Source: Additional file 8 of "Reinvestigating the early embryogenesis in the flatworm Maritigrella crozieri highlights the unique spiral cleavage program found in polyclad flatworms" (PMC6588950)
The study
The authors use live imaging and 3D reconstruction to follow the early divisions of embryos taken out of their egg shells, and compare them with the standard spiral cleavage pattern. In spiral cleavage, large vegetal cells (macromeres) divide unequally to give sets of four smaller cells (micromere quartets) towards the animal pole.

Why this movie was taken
It follows one living embryo, labelled 16/32-cell stage, around the time the macromeres 2A–2D form the third micromere quartet. mRNA for H2B-GFP, which marks nuclei and chromosomes, was injected at the oocyte stage; no treatment is mentioned. Both panels show the same embryo and signal: left at high brightness, so that faint autofluorescence labelled as cell membrane shows the cell outlines (nuclei are saturated); right at normal brightness, for the nuclei. The microscope is not named for this file, but is probably the OpenSPIM light-sheet. The printed clock runs from 01:56 to 03:49 (h:min); its zero point and the frame interval are not given. Scale bar 50 µm.

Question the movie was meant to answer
Does the outline of the macromeres change during this period, and if so, how does that relate in time to the state of their nuclei?

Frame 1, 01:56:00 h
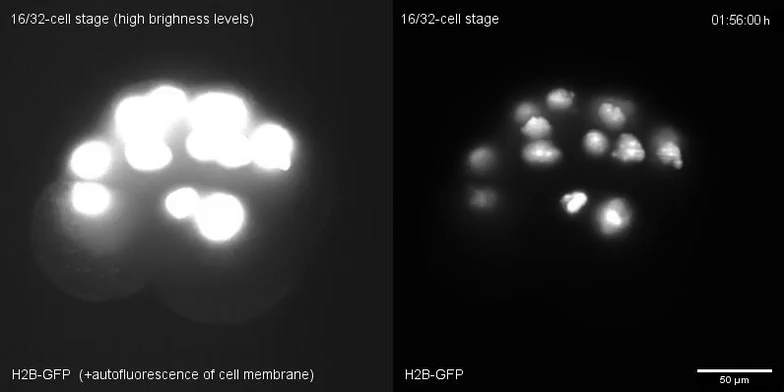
This polyclad embryo is dividing by spiral cleavage, in which the large, yolk-rich macromeres bud smaller micromeres toward the animal pole. At the nominal 16-cell stage, four macromeres (2A–2D) carry a cap of twelve first- and second-quartet micromere cells, and each macromere is due to produce a third-quartet cell. To divide so unequally, a macromere must hold its spindle near the animal side and place its furrow there, while its actomyosin cortex sets the shape of the remaining cell. The movie asks whether that cortex reshapes the macromere in step with its nuclear cycle, which H2B-GFP reports through chromatin.

The animal cap is crowded with nuclei, while two large macromeres bulge vegetally with smooth, rounded outlines and no evident furrow or protrusion; the others are probably hidden or out of focus. The nuclei closest to these macromeres lie toward the animal side, as expected for cells that divide unequally. The cells are not all in one state: one vegetal nucleus is compact and intensely labelled, suggesting condensed chromatin, whereas its neighbour is larger and round with a bright core. Several micromere nuclei are lumpy, which could mean chromosome condensation or nuclei re-forming from separate chromosome vesicles; one frame cannot decide.

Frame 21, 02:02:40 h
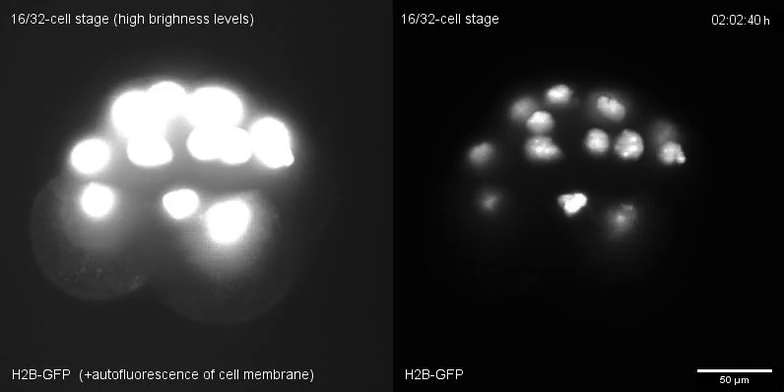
The larger macromere has probably entered mitosis by breaking down its nuclear envelope. Its round nucleus keeps its edge and bright core until about 02:00:20; by 02:01:40 the round signal has collapsed to a faint, irregular remnant, while a haze spreads into the surrounding cytoplasm and persists. Loss of the envelope would let unbound H2B-GFP escape, leaving only the histone bound to condensing chromosomes. Defocus could dim the nucleus, but would not readily explain the spreading haze.

The neighbouring macromere already has such a haze around its weak chromatin, which becomes more compact, so it may have entered mitosis earlier; the macromeres then would not be in strict synchrony. Both keep smooth, rounded outlines, so nuclear breakdown is not yet accompanied by visible cortical reshaping or a furrow.

Some lumpy micromere nuclei become rounder, favouring reassembly after division over condensation. The compact, bright vegetal chromatin persists without separating, so its stage stays uncertain.

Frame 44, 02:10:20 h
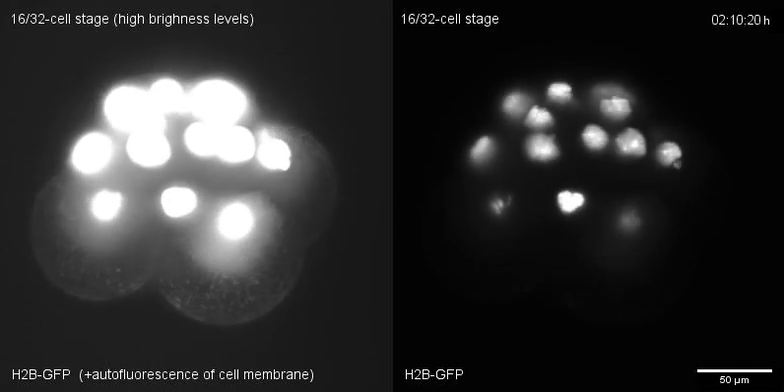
A third large cell, beside the animal cap and probably another macromere, now appears to break down its nuclear envelope. Its blurred nucleus is still present at 02:05:20, but by 02:06:40 it has largely dispersed, and H2B-GFP spreads through a big cell whose rounded edge was barely detectable before. That edge becomes visible probably because released histone lights the cytoplasm, so it is not evidence of a new bulge. This supports slightly staggered mitotic entry among the large cells, with breakdown a few minutes apart.

In the two vegetal macromeres, the haze persists while chromatin condenses further. The larger cell's irregular remnant shrinks to a small, faint patch; its neighbour's resolves into compact clumps, which shift slightly toward the embryo's middle. This fits prometaphase, when the spindle gathers and positions chromosomes, but no two separating sets are visible. Their outlines stay smooth and round, without furrows. The bright vegetal chromatin is still undivided but has grown from about 165 to 200 µm² since the start and filled in its lobes, as a nucleus re-formed after the previous division would; condensation alone should not enlarge it.

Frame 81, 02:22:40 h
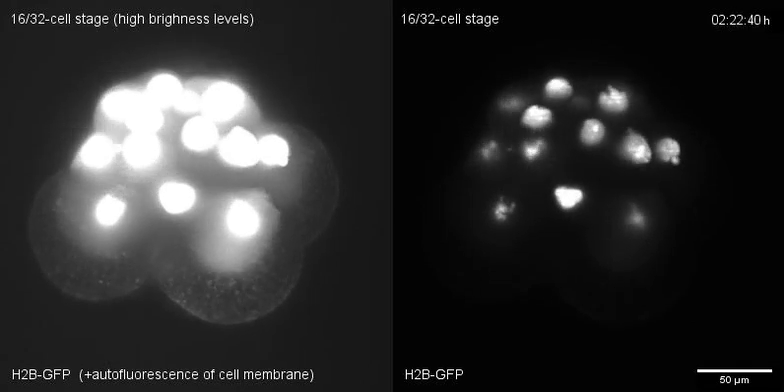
Mitotic entry has now reached the animal cap, roughly 20 minutes after the larger macromere. One micromere nucleus above the left macromere coarsens into clumps by 02:18:40, loses its round edge by 02:20:40 and ends as a small irregular chromatin mass, fitting condensation followed by envelope breakdown. The outermost cap nucleus on that side breaks into faint patches by 02:22:40, while two upper nuclei fade from about 02:20:40 as a haze fills the cap cells and reveals their edges, probably released H2B-GFP. Other micromeres keep intact nuclei, so the cap is not synchronous. In these cells, the lumpy texture just before breakdown reads as chromosome condensation.

The macromeres are still in a prometaphase-like state: their chromatin stays clumped and undivided, with no anaphase and no furrow. Their outlines remain smooth and close to circular arcs, so some 20 minutes of open mitosis has passed without evident cortical reshaping. The bright vegetal chromatin changes little beyond its contour, as an intact nucleus would.

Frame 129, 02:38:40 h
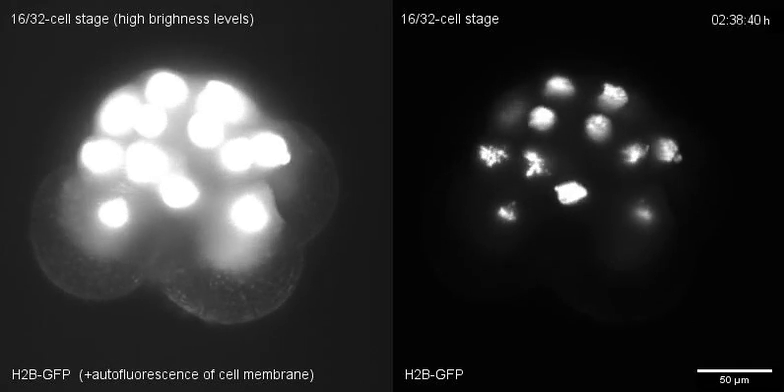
Mitosis keeps spreading through the animal cap. The large lumpy micromere nucleus above the right macromere still has a round edge at 02:28:00. By 02:30:40 it has opened into scattered clumps, and these gather into a smaller mass by 02:38:40. This fits envelope breakdown followed by spindle microtubules drawing the chromosomes together. On the left, the outermost micromere's faint patches sharpen into many bright clumps and its neighbour's mass becomes branched, probably condensed chromosomes not yet aligned. Several upper nuclei stay compact and rounded, so the cap remains asynchronous.

The left macromere's straggling chromatin draws into a tighter mass, suggesting slow congression, while the right one's stays a faint patch. Neither separates, about 37 minutes after the right macromere's envelope broke down. Such a long delay could reflect slow chromosome capture in large yolky cells, or stress from injection or imaging. Both outlines stay smooth, so prolonged prometaphase alone has not reshaped the cortex. The bright vegetal chromatin becomes blockier but remains undivided.

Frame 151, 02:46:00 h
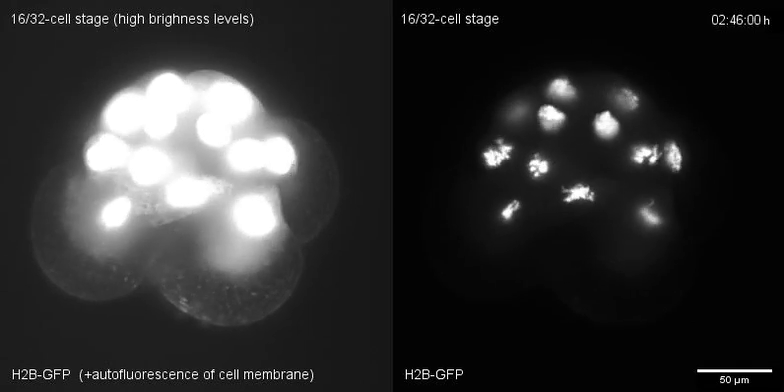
The right and left macromeres appear to be nearing metaphase, about 44 minutes after the right one's nuclear envelope broke down. Each draws its chromatin from an irregular patch into a short oblique bar, as expected if the spindle is aligning chromosomes into a plate seen edge-on. A strand still trails from the right macromere's bar, so congression may be incomplete. Neither bar has split, and both outlines stay rounded without a furrow, so the cortex has not visibly responded to alignment.

The bright, blocky chromatin between them was evidently an intact, condensing nucleus. Between 02:41:00 and 02:42:20 it opens into branched chromosomes, while released H2B-GFP probably fills an angular cell wedged between the macromeres and cap. That makes it more likely a micromere than a macromere.

In the cap, the outermost right nucleus loses its round form and narrows into clumps, probably after envelope breakdown. The upper right one becomes faint and speckled, though defocus could contribute.

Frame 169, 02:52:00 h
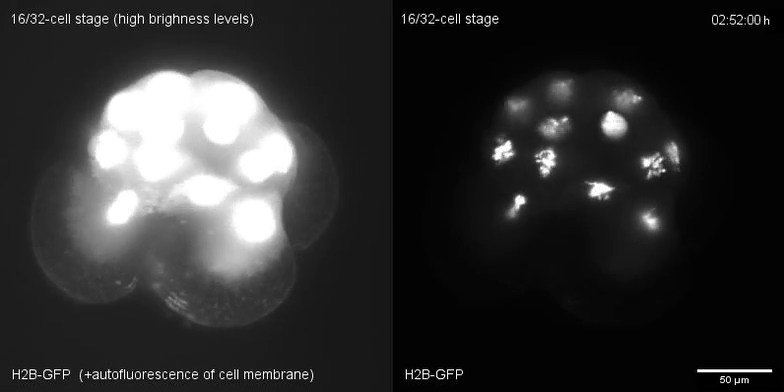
The left macromere's chromatin changes from a bar into a dumbbell, with a compact, bright mass toward the animal side joined to a dimmer, trailing part. This could be early anaphase, but the two parts do not move steadily apart after about 02:48:00, so an uneven or tilted plate with lagging chromosomes is at least as likely. The right macromere gathers its chromatin into a tighter focus, though its stray strand persists, suggesting that congression is nearly complete.

The right macromere's animal flank, facing the third large cell, now begins to draw inward. The outer notch between the two cells deepens only from about 3.5 to 4.5 µm and slips vegetally, so movement of the neighbour may explain much of it. The left macromere keeps an almost circular outline, and neither cell has a furrow.

The wedged micromere pulls its branched chromosomes into a denser mass that travels toward the right macromere, farther than its neighbours move, so its spindle is probably repositioning. In the cap, the inner left nucleus stays rounded until about 02:50:00, then becomes faint, scattered clumps by 02:52:00 as surrounding haze increases, fitting envelope breakdown. Its inner right counterpart remains rounded and bright.

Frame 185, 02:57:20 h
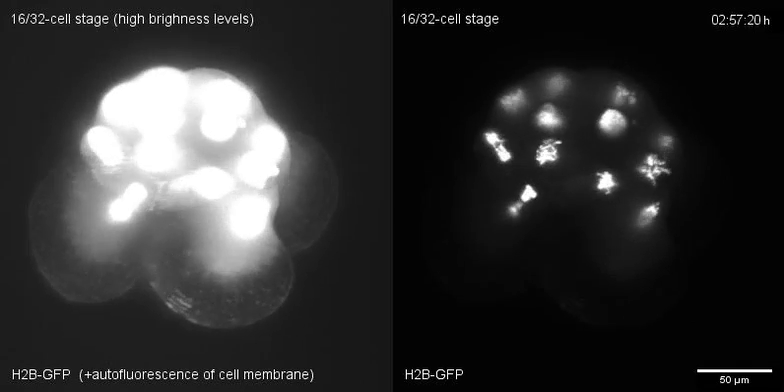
The left macromere has probably begun anaphase, and its outline starts to change with it. The brighter part of its dumbbell moves steadily toward the animal cap while the dimmer part stays nearly in place, widening their spacing from roughly 9 to 14 µm with a faint bridge between; lagging or tilted chromosomes remain possible. A daughter set drawn animalward would suit unequal division. At the same time the cell's vegetal surface, close to a circular arc until about 02:50, turns faintly angular, departing from that arc by 1–1.5 µm. The change is small, but no furrow accompanies it.

The right macromere tightens its chromatin until about 02:55:40, then opens it into an oblique, uneven band, perhaps a plate turning or chromosomes starting to part. Its notch with the third large cell deepens to nearly 6 µm as the animal flank becomes more concave, although that neighbour is moving too.

In the cap, the outermost left micromere compacts its clumps by 02:53:40, then stretches them into a bar about 20 µm long with unequal ends, either an edge-on plate or early anaphase. The wedged micromere gathers its chromosomes further, while the inner right nucleus remains largely rounded, so divisions stay staggered.

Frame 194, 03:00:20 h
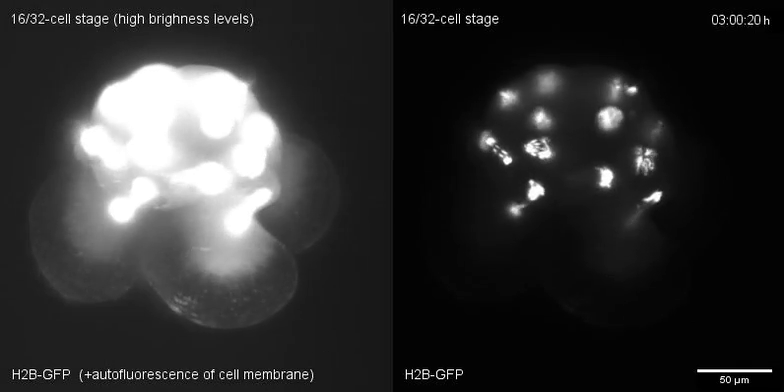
Both macromeres now appear to be in anaphase, pulling unequal-looking chromatin masses apart. The right one stretches its uneven band from under 20 to about 30 µm: a compact, bright end moves toward the cap while a fainter tail reaches back into the yolky cytoplasm. The band was therefore probably the start of separation. The left one widens its two masses further, from about 14 to 17 µm, strengthening the anaphase reading. The dimmer vegetal sets could be lagging or out of focus.

The right macromere reshapes as the band elongates. The concave flank beside the moving chromatin steepens, the outer notch deepens from about 6 to 8.5 µm in three minutes, and the surface just vegetal to it begins to bulge by about 02:59. The concavity could be an early furrow near the animal pole, but the shifting neighbour could also contribute. The left macromere keeps its faintly angular vegetal outline.

The outermost left micromere separates two chromatin ends with strands between them, clearly favouring anaphase. Its inner neighbour reorganises clumps into roughly parallel rows, perhaps at anaphase onset, while the outer right micromere still holds loose clumps. The inner right nucleus becomes mottled but stays round, consistent with late condensation.

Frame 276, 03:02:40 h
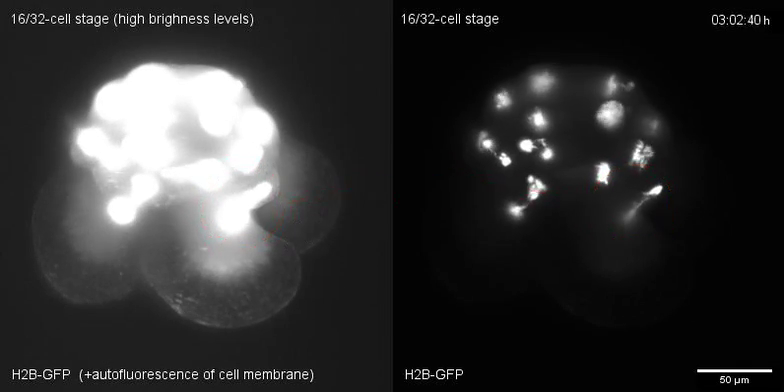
The right macromere is now changing shape while its chromosomes separate. Its outline, vegetal to the notch beside the anaphase chromatin, swells by about 2–3 µm into a rounded shoulder against the neighbouring large cell, and the notch reaches its greatest depth, nearly 9 µm. The authors label this shoulder a protrusion and the chromatin anaphase at 03:02:20. The chromatin barely lengthens, still spanning about 26–30 µm, but its bridge sharpens between the compact animal end and the dim vegetal tail. In human cells, the anaphase cortex softens at the poles and constricts at the centre (PMC8490981); a similar imbalance could push yolky cytoplasm outward here, but no cortical marker reports it. The notch is not yet clearly a cleavage furrow. The left macromere's chromatin masses hold their spacing, and its vegetal surface stays faintly angular.

In the cap, the inner left micromere resolves its rows into two masses roughly 14 µm apart, confirming anaphase. The wedged micromere narrows its chromatin into an upright bar, probably a metaphase plate. The outer right micromere remains clumped.

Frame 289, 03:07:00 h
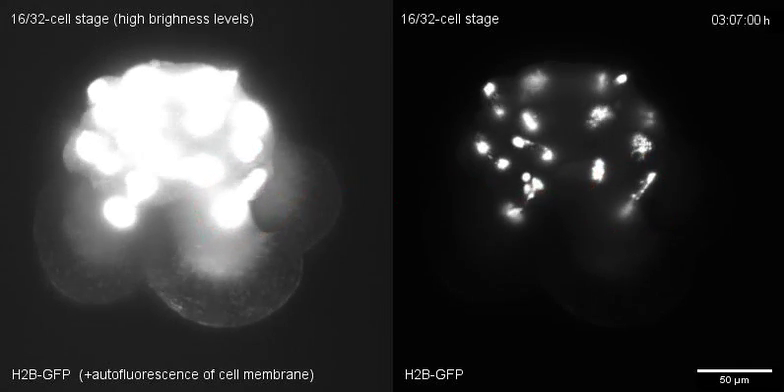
The right macromere is still in anaphase, apparently with chromosomes slow to part: its bridge, spanning roughly 30 µm, breaks into bright beads between the animal end and the dim vegetal tail, as lagging or stretched chromosomes would. The shoulder is still visible, but it has passed its peak. The notch with the third large cell shallows from nearly 9 to about 7 µm from 03:04 onward, and the sharp boundary between the two cells blurs, as if they were pressing together. No furrow cuts through.

The left macromere's animal chromatin rounds into several globules, one clearly detached by 03:05:00. These could be karyomeres, small chromosome-containing vesicles that later fuse into a nucleus, or merely clustered chromosomes. Its vegetal outline remains slightly faceted, up to about 2 µm off a circular arc.

In the cap, the inner right nucleus loses its round edge between 03:02:40 and 03:04:00, leaving clumps: envelope breakdown, over an hour after the right macromere's. The upper left micromere splits its chromatin into two sets about 16 µm apart within some three minutes, and the inner left anaphase sets widen to roughly 22 µm. A micromere between them forms an oblique bar, while the wedged one holds its plate.

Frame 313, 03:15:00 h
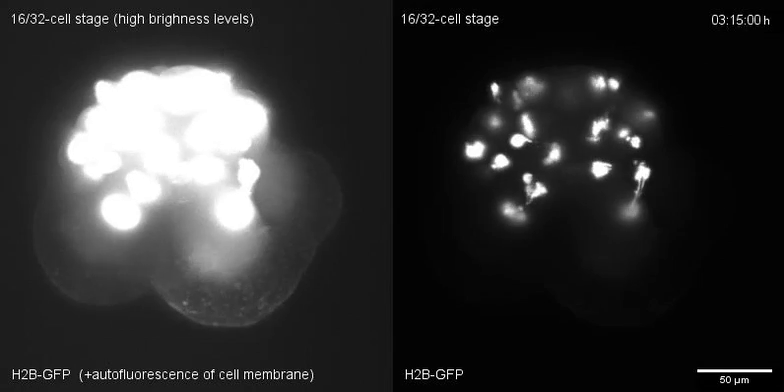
The right macromere now loses its protrusion while its chromosomes are still joined. The shoulder flattens and its notch with the third large cell fills from about 7 to 3 µm, leaving a nearly straight, oblique flank from about 03:11:00. The cell stays lopsided rather than round. This could be cortical relaxation that lets the two large cells press together, or the neighbour moving; neither can be separated here. The chromatin still spans about 30 µm; its animal end broadens while the bridge resolves into thin strands, probably lagging chromosome arms. No furrow visibly cuts through.

The left macromere keeps its two sets and detached globule, and its faceted surface smooths back toward a circular arc by about 03:13. Its cytoplasmic haze dims slightly, perhaps the first return of H2B-GFP to chromatin.

In the cap, the outermost left micromere's separated sets swell and become blockier, probably early nuclear reassembly. The outer right micromere splits its clumps into two sets by 03:11:00, but they stay only about 10 µm apart, so anaphase is likely rather than certain. The inner right one gathers its chromosomes into a ragged oblique band, as in congression. The wedged micromere holds its plate, which broadens at the end; no separation is visible.

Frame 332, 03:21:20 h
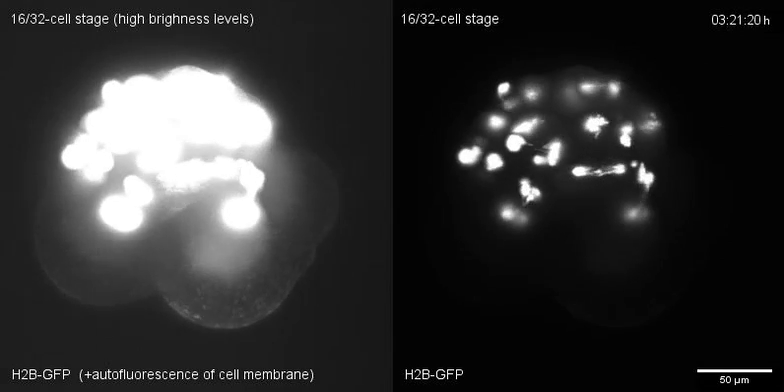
The wedged micromere has entered anaphase, confirming its upright bar as a metaphase plate. Its chromatin stretches from about 13 to 37 µm in six minutes, with two bright ends joined by thin strands. It divides across the animal–vegetal axis, far faster than the macromeres, perhaps because yolk impedes it less.

The right macromere's bridge thins while its animal chromatin stays compact. The blurred vegetal set broadens and brightens slightly, and the cytoplasmic haze starts to fall, so mitotic exit is probably beginning. The flank facing the third large cell stays nearly straight, with a notch of only 2–3 µm and no evident furrow: the protrusion has gone, although the cell is not yet round. The left macromere's detached globule draws against the larger mass, as karyomeres coalescing might; its outline is again close to a circular arc, and its haze keeps dimming.

In the cap, the upper right micromere pulls its two chromatin sets apart, joined by a bridge, indicating anaphase. The outer right micromere's two clumps turn and draw closer, to about 8 µm, so they could be a tilted pair of sets or a division that has stalled. The inner right one remains ragged and undivided.

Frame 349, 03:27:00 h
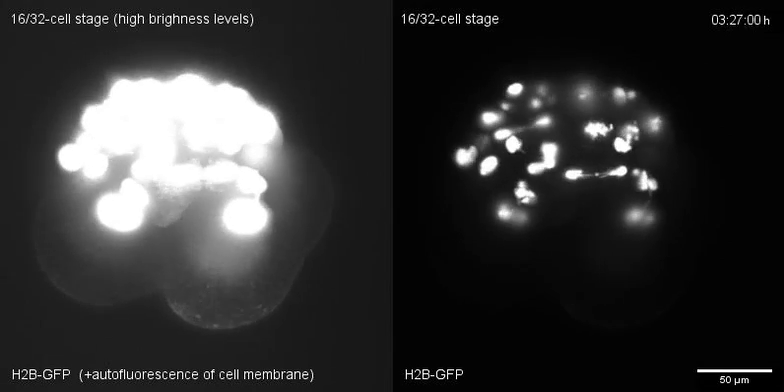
Anaphase now sweeps through more micromeres while the right macromere moves toward mitotic exit. The wedged micromere pulls its sets slightly farther apart, from about 37 to 42 µm end to end, as their ends compact and the connecting strands thin to a faint line with a central bead, perhaps a lagging fragment. In the left cap, the oblique bar parts into two masses about 29 µm apart within six minutes, so it was a plate. The inner left micromere loses its last connecting strand, while one set of the outermost pair becomes a larger, smoother oval, consistent with nuclear reassembly. The inner right micromere flattens its chromosomes into a still-undivided band.

In the right macromere, the animal chromatin loosens into several lobes, and the blurred vegetal set widens into two lobes and brightens, probably as it decondenses and takes up H2B-GFP. A thin thread still joins the sets, so separation is not finished. With its protrusion already flattened, the cell begins to pull its oblique flank in and round up, and a shallow notch with the third large cell reappears further vegetally. No furrow shows. The left macromere's globules remain distinct, and its outline stays round.

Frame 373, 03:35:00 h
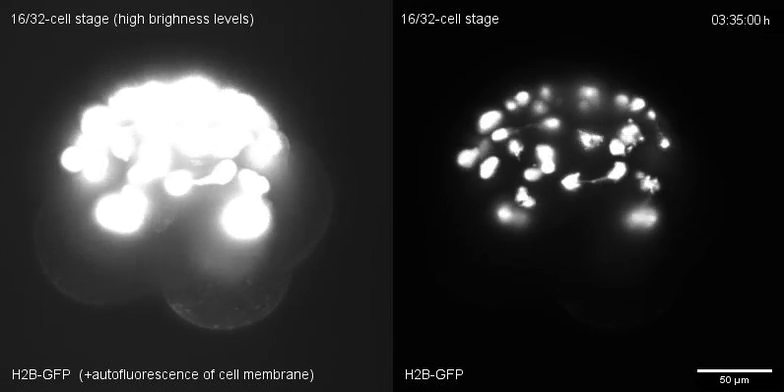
Micromeres now move into late mitosis and nuclear re-formation. In the wedged micromere, both sets swell and become blockier while staying about 32–34 µm apart between centres, still joined by a thin bridge, suggesting telophase. The H2B-GFP haze of its angular cell fades from between the macromeres, perhaps because the histone is imported into re-forming nuclei, though the cell may also be moving out of focus. At the cap's right edge, a speckled mass splits by 03:29:40, and its sets reach about 21 µm apart on a fine thread: anaphase. The outermost left set fills out into a large, smooth oval, while the inner right micromere's band turns and contracts without dividing.

The right macromere rounds up as its vegetal set swells and brightens markedly and its cytoplasmic haze falls. Together these suggest that a nucleus is re-forming in the yolky remainder of the cell. Its formerly oblique flank becomes curved, leaving a clear, shallow notch of 4–5 µm against the third large cell. Its animal chromatin remains lobed, and the thread to its vegetal set has nearly faded, suggesting late separation. The left macromere's globules pack closer, and its outline changes little. Neither macromere shows a furrow.

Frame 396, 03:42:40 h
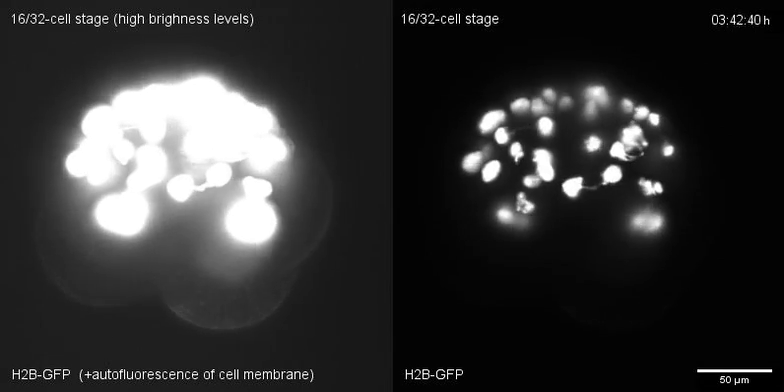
Micromeres that have finished anaphase are now rebuilding nuclei. In the wedged micromere the two sets draw back from about 32 to 28 µm apart, and the animal-side set becomes a smooth oval, as expected when the spindle disassembles and nuclei re-form. A thin chromatin bridge persists, so resolution is incomplete. A left-cap pair likewise rounds up and moves closer while its connecting thread fades. The outer right micromere shows curved strands around its two masses, suggesting poorly separated chromosomes. The inner right one contracts into a small ragged rosette, still without two visible sets; a plate turning toward the viewer is possible.

The left macromere's animal globules become a hollow-looking cluster of small lobes, strengthening the karyomere reading. The right macromere's animal chromatin settles into a row of clumps, with a faint thread to the vegetal set still visible until about 03:41:20. That vegetal set keeps growing and brightening as the surrounding haze dims further, so it rebuilds a nucleus ahead of its animal sister. The cell's outline stays rounded and the shoulder does not return. Neither macromere shows a furrow.

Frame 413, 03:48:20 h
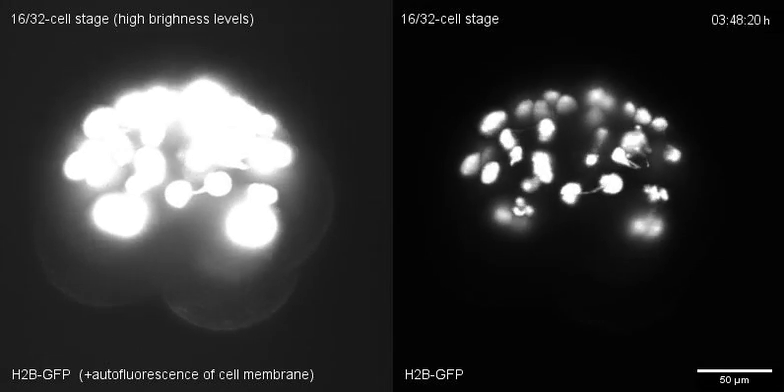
The inner right micromere finally enters anaphase, more than 40 minutes after its envelope broke down. Its ragged rosette elongates by 03:44:40 and parts into a compact, bright vegetal-side mass and a dimmer one toward the cap, about 17 µm apart by 03:48:20. The rosette was therefore probably a tilted plate, with one set now moving out of focus.

Other micromeres continue rebuilding nuclei. The wedged micromere's sets swell and become smoother about 28 µm apart, yet their chromatin bridge persists. Nuclei along the right cap edge also become rounder and fuller, whereas the outer right micromere keeps curved strands, probably poorly resolved chromosomes.

The left macromere's animal chromatin remains separate globules and the right one's a row of clumps, so neither has re-formed a single nucleus there, while the right one's large two-lobed vegetal set brightens further. Both outlines stay rounded, without a clear furrow. In this movie, the right macromere's protrusion therefore arose as its chromosomes began to part and flattened by about 03:15, with the chromatin still bridged; the left one's slight angularity likewise came and went during its own anaphase. The third-quartet cells' completion is not visible.

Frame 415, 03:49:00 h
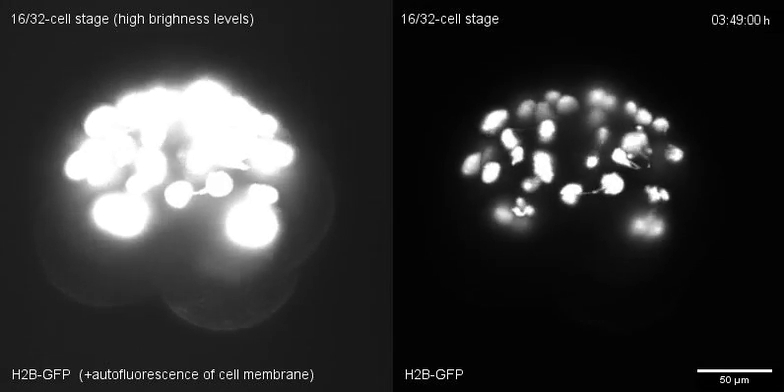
The embryo does not visibly change in these last 40 seconds, so the slow steps of mitotic exit are still under way as the movie ends. The wedged micromere keeps its two swollen chromatin sets about 28 µm apart on a thin bridge. The inner right micromere's sets hold their spacing. The left macromere's globules and the right macromere's row of clumps stay unfused. A blurred vegetal set lies near each: the left one dim, the right one broad, two-lobed and by now bright, probably decondensing, though defocus could broaden both.

Both macromeres remain smooth and rounded, so the right one's shoulder has not returned. Saturated nuclear signal hides the animal borders where a third-quartet furrow should form, and third-quartet cells are very small in this species (PMC2876153), so the lack of a visible furrow does not show that cytokinesis failed. The movie links the right macromere's transient protrusion to anaphase in time, and the left macromere lost its circular outline slightly during its own anaphase. It does not show what drives either change.

